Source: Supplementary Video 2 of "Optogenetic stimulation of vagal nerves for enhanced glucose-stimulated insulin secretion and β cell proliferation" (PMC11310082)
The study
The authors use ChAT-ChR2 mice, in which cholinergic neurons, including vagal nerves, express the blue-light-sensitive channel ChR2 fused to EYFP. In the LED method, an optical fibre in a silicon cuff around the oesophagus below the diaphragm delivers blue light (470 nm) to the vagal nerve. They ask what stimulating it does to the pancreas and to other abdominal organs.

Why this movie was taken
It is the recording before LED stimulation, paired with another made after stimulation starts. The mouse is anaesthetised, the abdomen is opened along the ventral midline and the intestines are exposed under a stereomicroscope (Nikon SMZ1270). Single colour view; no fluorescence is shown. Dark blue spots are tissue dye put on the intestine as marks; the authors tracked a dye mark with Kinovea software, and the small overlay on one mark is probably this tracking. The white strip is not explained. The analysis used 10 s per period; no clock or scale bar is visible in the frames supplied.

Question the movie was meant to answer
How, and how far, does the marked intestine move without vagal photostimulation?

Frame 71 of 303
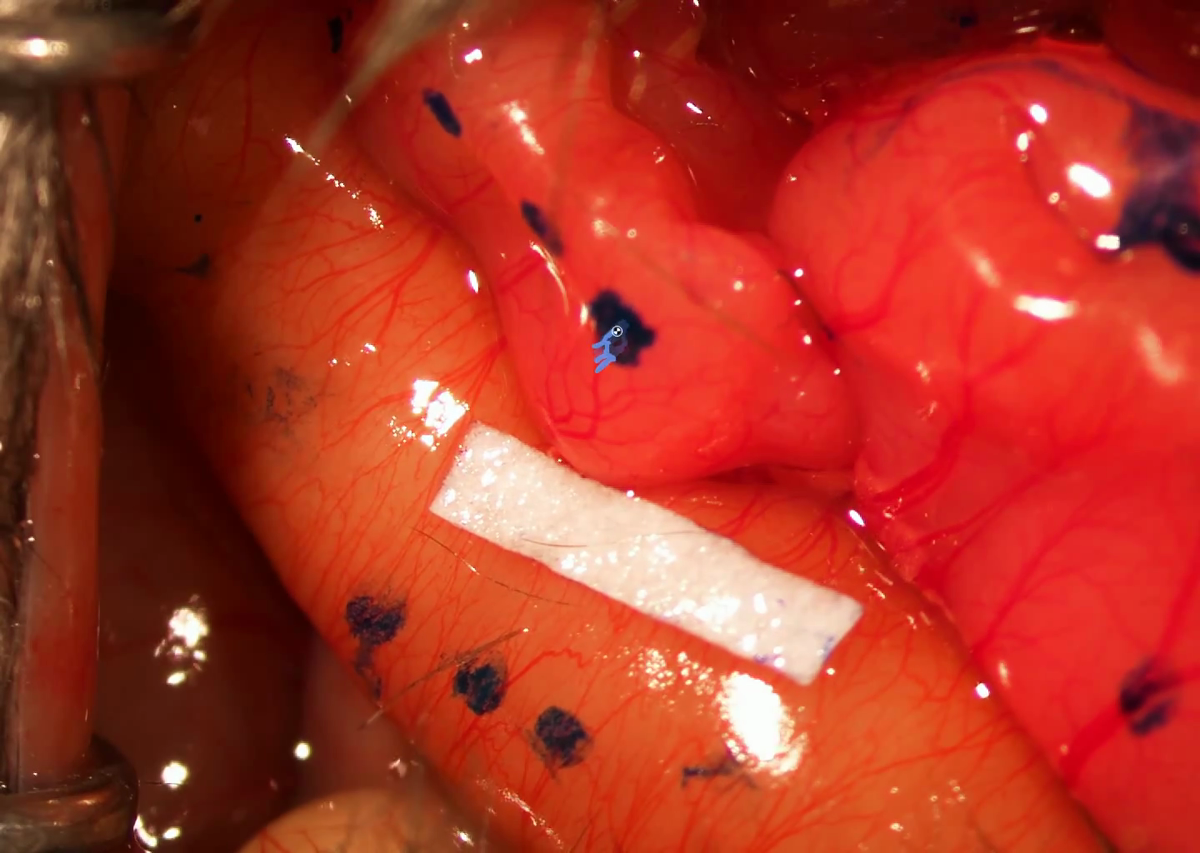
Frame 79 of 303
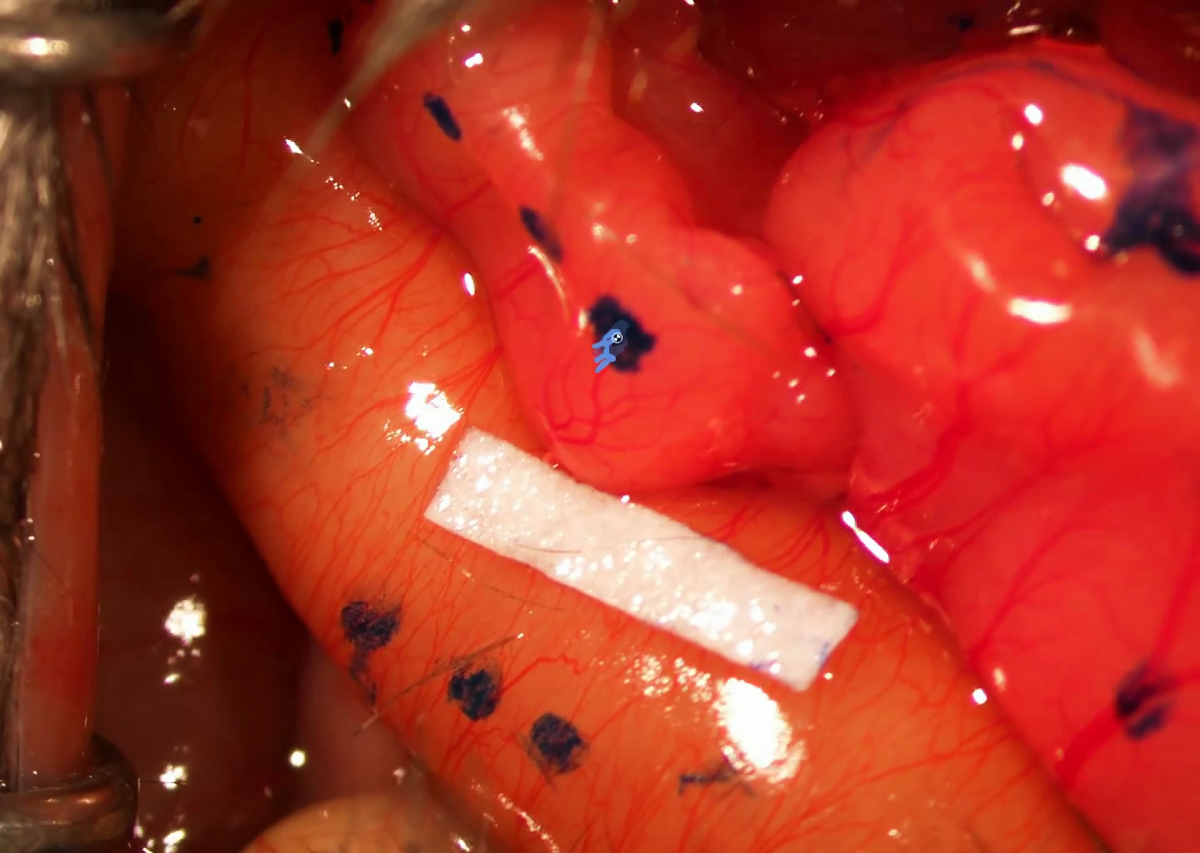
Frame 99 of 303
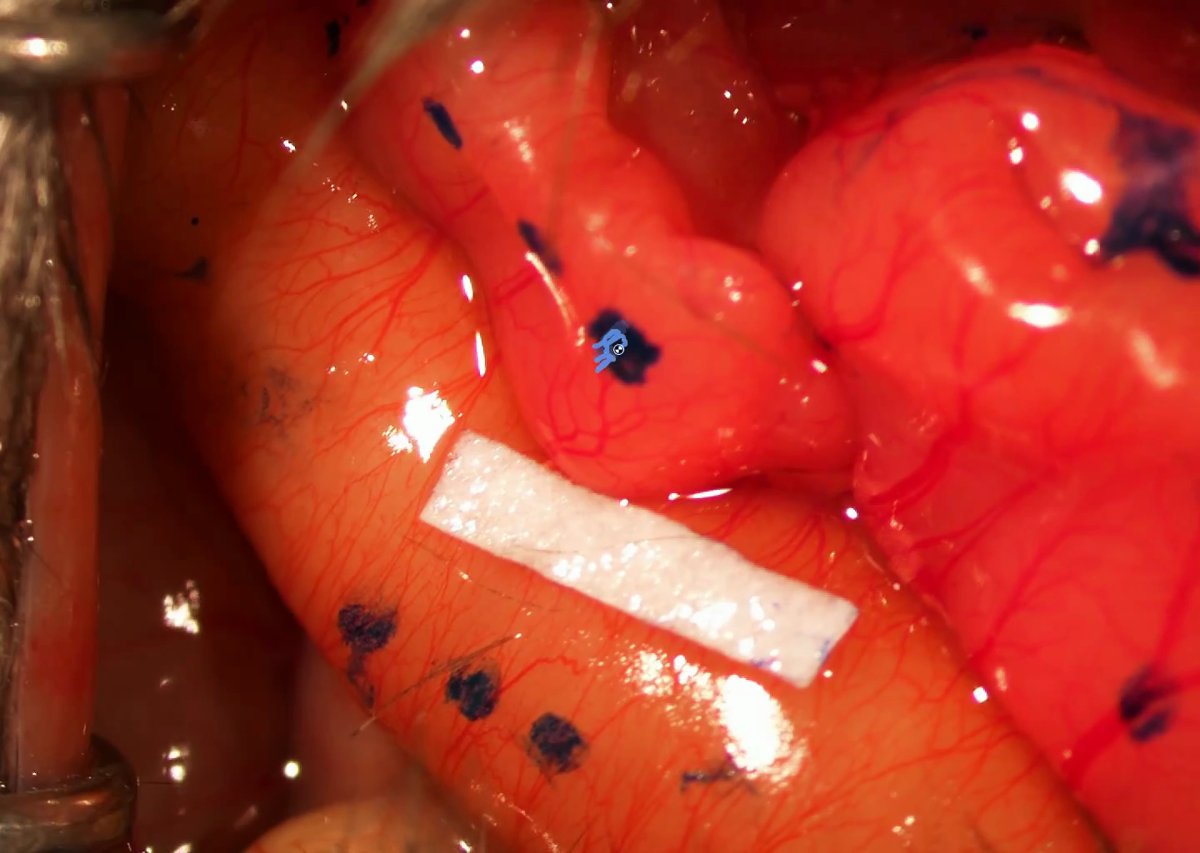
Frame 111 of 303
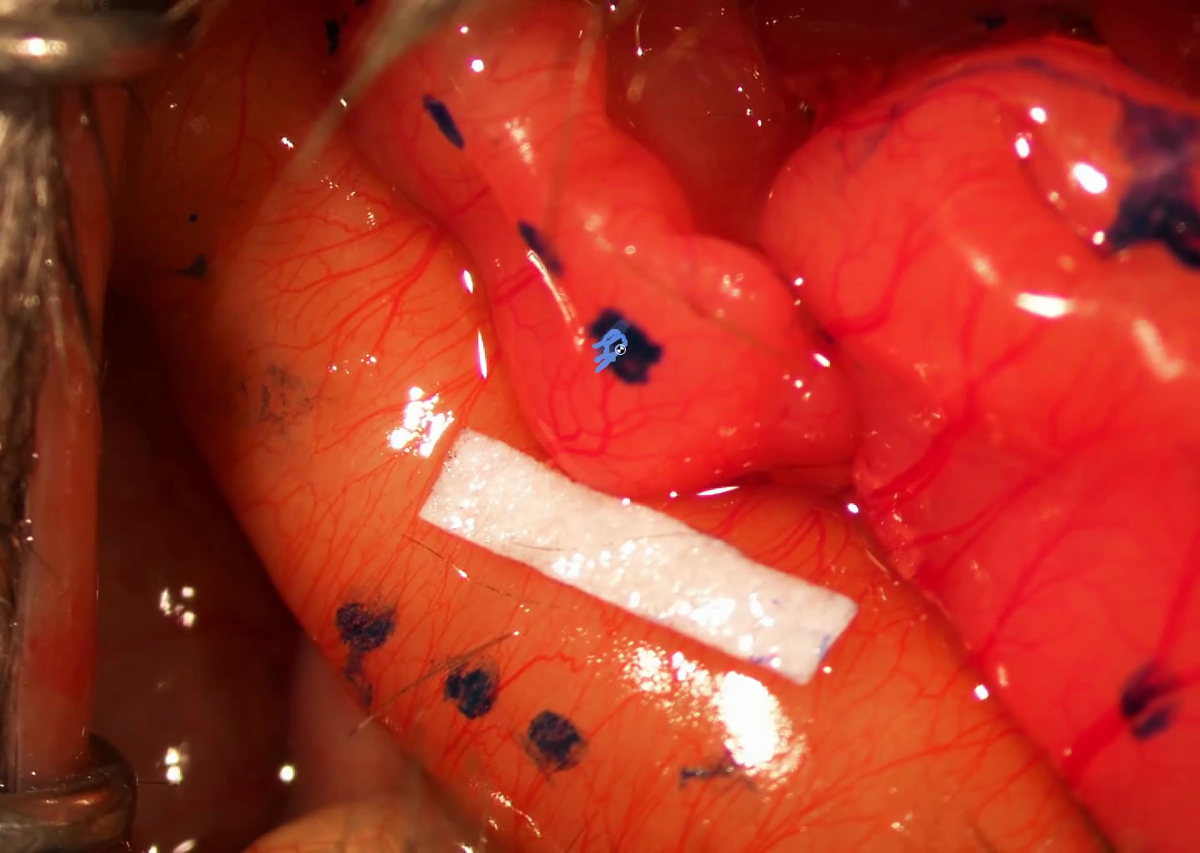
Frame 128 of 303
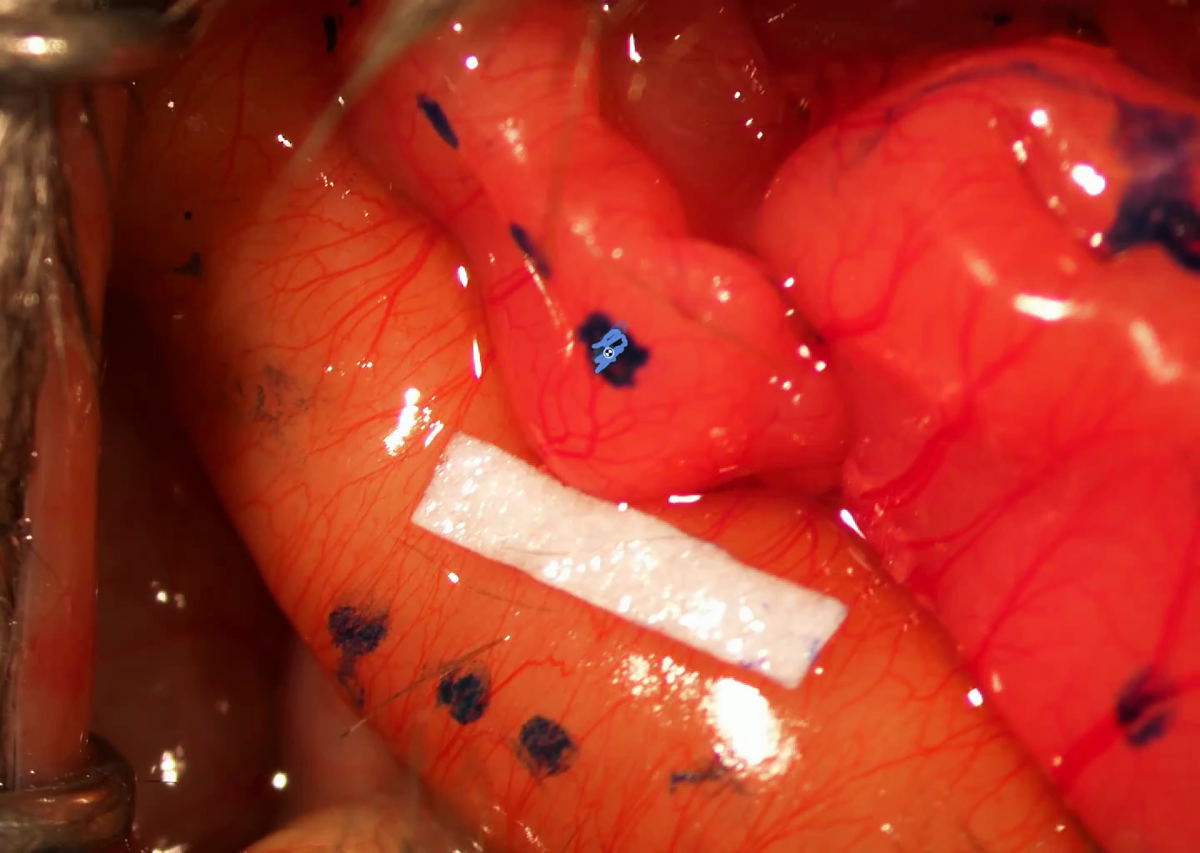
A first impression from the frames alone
A hidden neighbouring organ or bowel segment reorients slowly and further than the marked loops. Seen: a small round highlight on the dark tissue drifts toward the retractor from about frame 70 to 225. In the close-up its travel is several times that of the wide loop's dye row beside it. Over the same period the other highlights thin out, split and re-form, and from about frame 182 more pale tissue shows between the dark tissue and the wide loop. The retractor stays nearly fixed, so this is not camera motion. Known: a highlight exaggerates small tilts, so its travel is not wall displacement; the wider pale gap is the more direct sign. Inference: the notes proposed hidden bowel as one cause of the shared slow drift, and here an unmarked organ does change position or curvature. It could be bowel changing tone, another organ sliding, or fluid redistributing. The marked loops may then report a neighbour's movement.

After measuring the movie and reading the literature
Border of unmarked deep tissues shifts and returns
In one recording made before nerve stimulation, the visible border between two unmarked deep tissues beside the dyed gut loop creeps about half a millimetre towards the retractor over 7 seconds and swings about halfway back, further than the dyed loop beside it moves, but which tissue moves, and why, cannot be told.

What could not be shown comes first. Texture tracking does not tell which of two deep tissues moved. In a grid of pale patches only 5 of 12 tracked validly; three moved 12-14 px, like the wide loop (10-13 px), and two overlapping ones moved 42 px. This overturns my earlier three-patch impression that pale tissue moved with the border. Dark texture failed a near-stationary control. Active contraction and organ identity are untestable here.

What is seen is one border. Beside the dyed wide loop, dark red-brown tissue meets paler tissue. In 3 of 3 rows measured their border moves 44-51 px toward the retractor between frames 15 and about 230, then the mean returns about 26 px by frame 276. If the white strip is the 5 mm strip labelled in Video 4, this is about 0.6 mm in 7 s. The neighbouring dye moves 17 px, so the visible pale gap widens by 32 px and then mostly closes. The retractor moves 5 px or less, and the 13 breaths are separate brief pulses. The first reader was right that the pale gap widens and the camera does not explain it, but did not report the return. The long drifting highlight is two overlapping reflections, which inflates its travel.

I think ordinary slow movement of deep bowel is likeliest, by judgement: tone, filling and sliding are all possible, from either side. A changing shadow or translucency at a blurred border remains a real rival, strengthened by the failed texture test.

Does it carry the marked loops? The main movie offers one excursion, and its correlations fall after differencing. Video 3 offers one more, mostly under stimulation: only 4-12 px of border shift precedes the first flash. There the border goes right while the tracked mark rises; in the main movie it goes left while that mark rises. The sign disagrees in the one comparison possible, so simple driving is not supported, with stimulation a confound.

The paper plots path and maximum distance of one mark (Extended Data Figs 4b and 6g), and its Methods describe one tracked mark. The Reporting Summary, Fig. 3, Extended Data Fig. 1 and searched supplements add nothing on deep neighbours. The nearest paper opened, PMC5900429, already describes spurious passive movement and overlapping loops as problems. What remains new is one measured border excursion in one baseline movie: a mild caution favouring several marks and a local reference, not a finding about gut physiology. Marking and identifying both deep tissues would decide it.

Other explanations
(1) Only the dark organ retracts, rotates or slides (about 15%). For: its vessel-like line and lit interior fade around frames 203-220 and its bulge narrows; valid pale patches mostly move no more than the wide loop. Against: dark texture is unreliable. This now stands level with movement of the pale tissue; both lie largely within the best explanation if the dark organ is bowel, so this 15% is for a non-bowel organ.
(2) Changing shadow, focus or translucency displaces a blurred border with little tissue movement (about 12%). For: an oblique lit/unlit line, darkening after about frame 210, failed texture test. Against: the gap outline changes shape and then reverses, and a highlight on it moves 57 px over frames 70-206.
(3) Draining film moving highlights only (under 3%): the border moves too, though highlights do split and relay.
(4) Camera or retractor motion (under 3%): retractor 5 px or less.
(5) Breathing: 13 separate pulses; the border responds by mostly 1-4 px with some larger outliers, under 2% for the slow shift.
(6) Wide loop merely uncovering pale tissue (about 5%): the gap widens 32 px after subtracting dye1.
Separate question, hidden tissue drives the marked loops (about 7%): main-movie correlations of 0.64-0.88 in size rest on one excursion and fall to 0.12-0.53 after differencing. The tracked dye rises in both movies while the border goes left in one and right in the other, and after about frame 140 in Video 3 the border reverses while the dye still rises. Sign agrees in 0 of 1 cross-movie comparison; stimulation confounds it.

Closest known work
Nearest: PMC5900429 (opened by keyword), review of gut video mapping. Same: 'spurious' movement when contraction draws or pushes adjacent wall, 'shunting', and overlapping loops at laparotomy confounding edge detection. Differs: mostly wall of the same gut length. Left as new: only the size and return of one deep border beside one tracked mark in this recording.
PMC6037484 (opened by keyword): respiration and peristalsis move abdominal tissue under intravital imaging, treated as artefact to correct; no identified neighbour.
PMC12663643 (search opening only): bowel-loop motion on human 3D cine-MRI.
PMC10703907 (search opening only): multi-parameter tracking of mouse small-intestinal peristalsis.

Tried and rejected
Withdrawn after checking: that pale tissue is shown moving with the border. The stricter grid passed 5 of 12 patches outward and 3 of 12 on return; in Video 3, 3 of 9 passed for frames 30-125 (+2.5 to +12 px, against a border shift of about 35 px) and 3 of 9 for 130-200 (-2 to +12 px, mostly opposite to the border). The wide-loop control passed 4 of 4 in the main movie but 1 of 2 in each Video 3 interval.
Maximum-gradient edge finder jumped, replaced by half-level crossing, with residual jumps at y=670 near frame 190 and y=730 near 55-65. First optical-flow script gave no output; rerun gave implausible vessel shifts (-55, -66 px) and -10 px for the hair. Lead/lag: starts differ (border from about 75-100, loop neck from about 150) and extremes fall near 225-240, but one excursion supports no timing claim. Video 3 tracked-dye and loop-neck templates were lost in later frames; those values ignored.

